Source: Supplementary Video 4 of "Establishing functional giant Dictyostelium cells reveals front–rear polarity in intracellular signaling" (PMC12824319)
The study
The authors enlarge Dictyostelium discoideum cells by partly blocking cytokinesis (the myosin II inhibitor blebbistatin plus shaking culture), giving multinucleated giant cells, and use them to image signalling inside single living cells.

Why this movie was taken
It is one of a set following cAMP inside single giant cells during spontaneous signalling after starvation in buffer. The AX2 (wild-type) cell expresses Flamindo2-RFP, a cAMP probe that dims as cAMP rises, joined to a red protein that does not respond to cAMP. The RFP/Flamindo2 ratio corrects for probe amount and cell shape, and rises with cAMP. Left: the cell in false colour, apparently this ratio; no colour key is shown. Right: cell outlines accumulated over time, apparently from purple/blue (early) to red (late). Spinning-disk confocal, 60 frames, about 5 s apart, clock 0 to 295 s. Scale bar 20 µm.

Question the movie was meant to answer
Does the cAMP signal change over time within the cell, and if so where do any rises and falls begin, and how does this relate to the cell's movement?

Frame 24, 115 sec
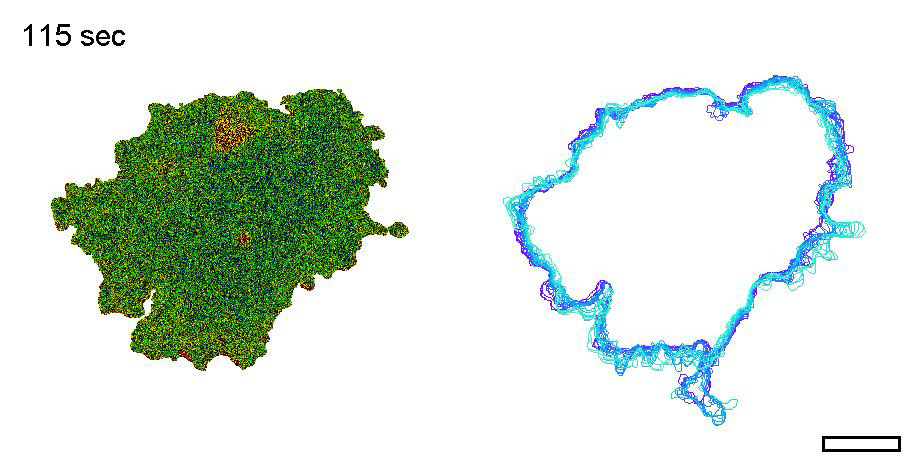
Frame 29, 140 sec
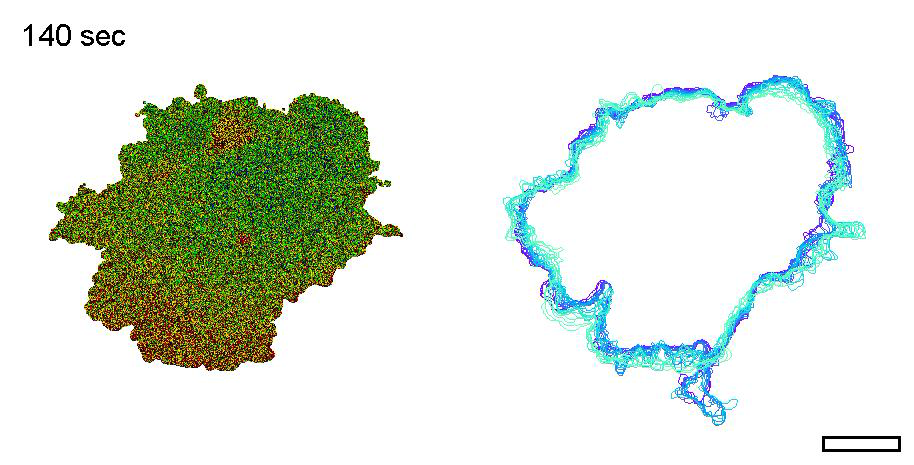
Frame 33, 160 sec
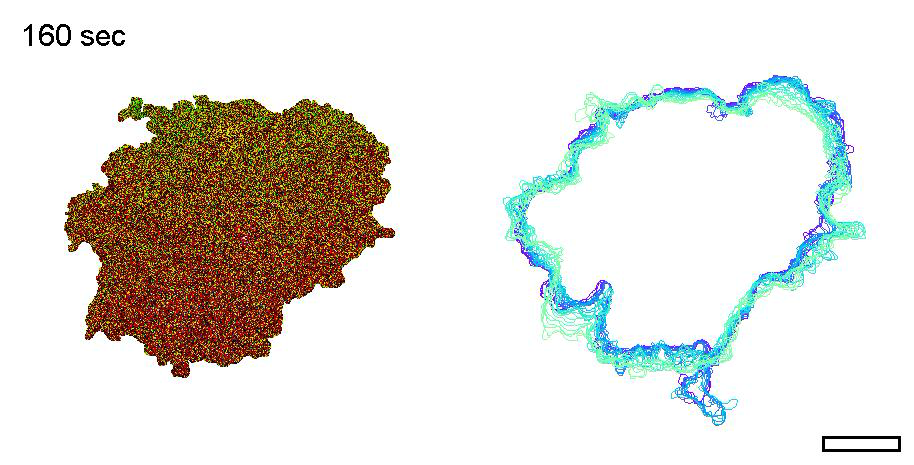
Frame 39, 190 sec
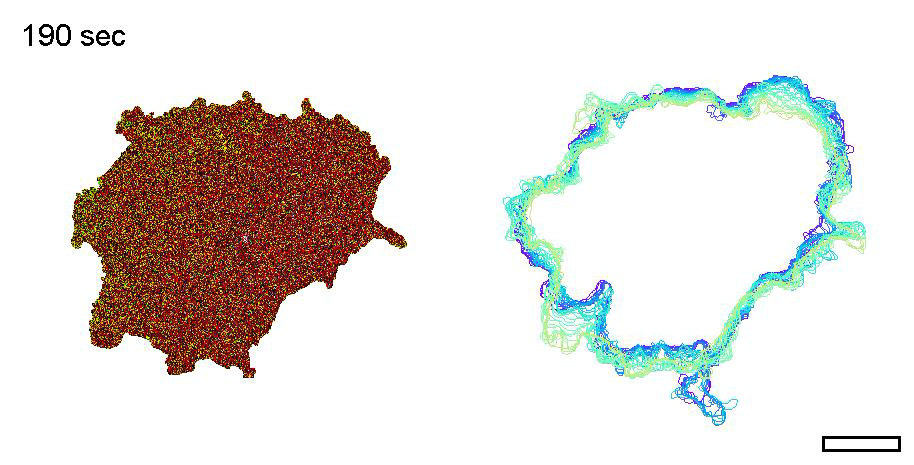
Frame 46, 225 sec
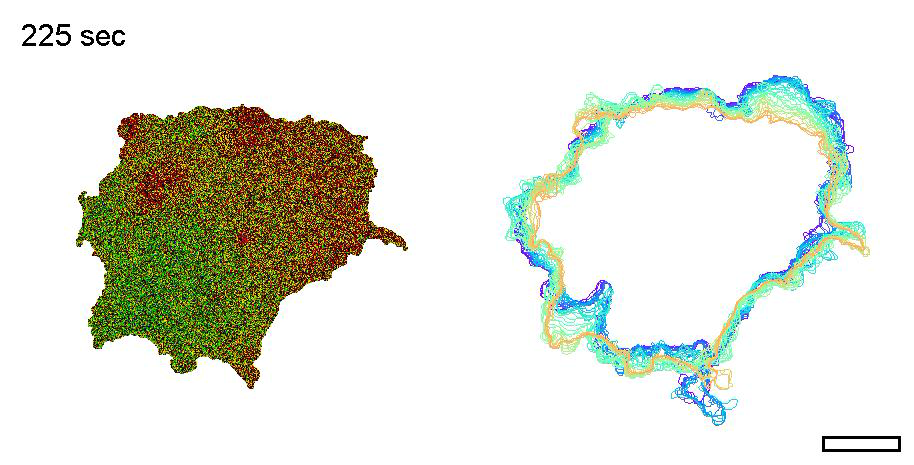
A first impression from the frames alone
The fall is a travelling front too, on a different axis from the rise. Seen: the ratio rises from a broad strip along the lower and lower-left margin from about 115-130 s and moves upward. It falls first along the left flank from about 205-215 s and moves to the right, so the gradient at 225 s is reversed and rotated relative to that at 140-150 s. The left flank rises after the lower margin but falls first, so its high phase looks shorter. Inference: termination is set locally, by receptor adaptation or RegA reactivation, and is not just whole-cell decay. It may have its own spatial map, or an extracellular stimulus may have turned during the pulse. Diffusion smooths both fronts.

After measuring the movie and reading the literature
CAMP rise and fall sweep along different axes
In one giant Dictyostelium cell, in each of four pulses, the cAMP signal rises from the bottom but falls first on the lower-left or left side, so the start and end of a pulse cross the cell in different directions, as the source paper's supplement already maps.

A starving Dictyostelium cell answers a cAMP pulse by making cAMP and then clearing it. The question is whether clearing begins where making began. Perfusion, regA-null cells and imaging of outside cAMP are absent here, so the cause cannot be tested.

The observation holds for this one pulse. Timing half-rise and half-fall in 271 blocks, the rise swept at 74 deg [70,80] and the fall at 47 deg [36,64]. With late pockets removed the gap was 47 deg [38,56], and in a central disc 40 deg [28,49]. The left rose about 5 s after the bottom, fell about 3 s before it, and stayed high for 71.5 s against 79.3 s. Against it: at the 25% level the intervals overlap, and in a central box with pockets kept the axes nearly agree, rise 70-78 and fall 59-74. The gradient is reversed because the lower-left leads both times; the fall does not run backwards.

It repeats in 3 of 3 later pulses of the same cell, so 4 of 4 pulses in one cell. Differences were 47, 49, 82 and 116 deg pocket-free, or 40, 40, 65 and 91 in the disc. The fall axis is not turning steadily: pulses 1 and 2 overlap, and pulses 3 and 4 agree in the disc. Two of two other cells behave differently: the fall runs roughly back along the rise axis, 158 and 174 deg apart, with poor fits.

What is seen is that the place of first fall is not fixed by the place of first rise. That receptor adaptation, RegA, a turning stimulus or rear vesicles cause this is untested. I favour a slower internal map, at about 60%. The authors' rear rule fits Fig. 3 and Fig. 5 cells, but fits this cell poorly: its fall starts lower-left, then at the left, while the cell moves downward.

The source paper already has it. Supplementary Fig. 10 maps both half-times for this pulse and draws both axes; Supplementary Fig. 11 does so for all four, and the text describes the moving fall site. Three of four pulses broadly agree with mine. For pulse 1 their rise and fall lines, about 53 and 81 deg, lie in the opposite order. In a copy of their method the late corner moved my fall from 30 to 62 deg, so it explains part of the gap and no more.

Nearest opened work besides this paper is a review of pulse shut-off, with no within-cell map in the passages read. Verdict: real, and already plotted. What remains is a caution, from one cell, about calling its fall site the rear.

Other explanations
None was tested directly; the shares below are one set with the 60% above, which includes the authors' rear-vesicle clearance as a special case.
1. Local receptor adaptation or RegA on a fixed delay from onset, as sole cause (10%). For: pulses 1-2 correlate 0.76 and 0.71. Against: left rises later but ends earlier; -0.10 in pulse 4; negative in 2 of 2 other cells. Adaptation or RegA with its own spatial map is not excluded and falls within the 60%.
2. The outside stimulus turned during the pulse (12%). For: outside cAMP is not seen; the rise axis itself moves 81 to 109 deg. Against: a similar turn would be needed in 4 of 4 pulses.
3. Cell geometry, i.e. faster local loss where the cell is thin or has more membrane (13%). For: durations differ by region. Against: ratio imaging cancels probe amount, but not real geometry; no thickness data.
4. Artefact of colour scale, pockets, noise or cell shape (5%). For: 25% intervals overlap and the axes nearly agree in the central box with pockets kept. Against: bootstrap, 75% level, pocket removal and central disc keep the difference in 4 of 4 pulses.
Special case, clearance at rear vesicles (authors' model). For: Fig. 5 shows vesicles and early decay at the rear of another cell. Against: the fall site here is lower-left, then left, not the trailing top.

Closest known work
PMC12824319 (source, opened): same cell, same 4 pulses, half-time maps and axes for both rise and fall. Left over: sector durations, bootstrap intervals, and sensitivity of the pulse-1 fall axis to the late pocket.
PMC10865387 (opened): review; ACA shut-off and RegA reactivation end the pulse, and cAMP is released from the posterior; no map of cytosolic decay inside a cell in the passages read.
PMC5445419 (opened): ACA protein and mRNA at the cell posterior; no cAMP imaging in the passages read.
PMC6478855, PMC6345914 (abstracts only): cAMP waves across cell populations.
Five searches gave no earlier within-cell fall map; limited to titles and abstracts.

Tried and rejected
Uniform decay: rejected (fall spread 18 s in this movie). Fixed-delay replay: rejected over the set, partly true in pulses 1-2. Duplicate frames: none in 4 of 4 movies checked. Backward-running fall in this movie: not supported. My first draft said the fall axis turned steadily and that different axes repeated in 5 of 5 movies: both withdrawn; the count is 4 of 4 pulses in 1 cell, and 2 of 2 other cells run nearly back along the same axis. My claim that the paper's pulse-1 fall line is wrong because of the pocket: withdrawn; the pocket explains only part. RegA, receptors and outside gradient: not testable.

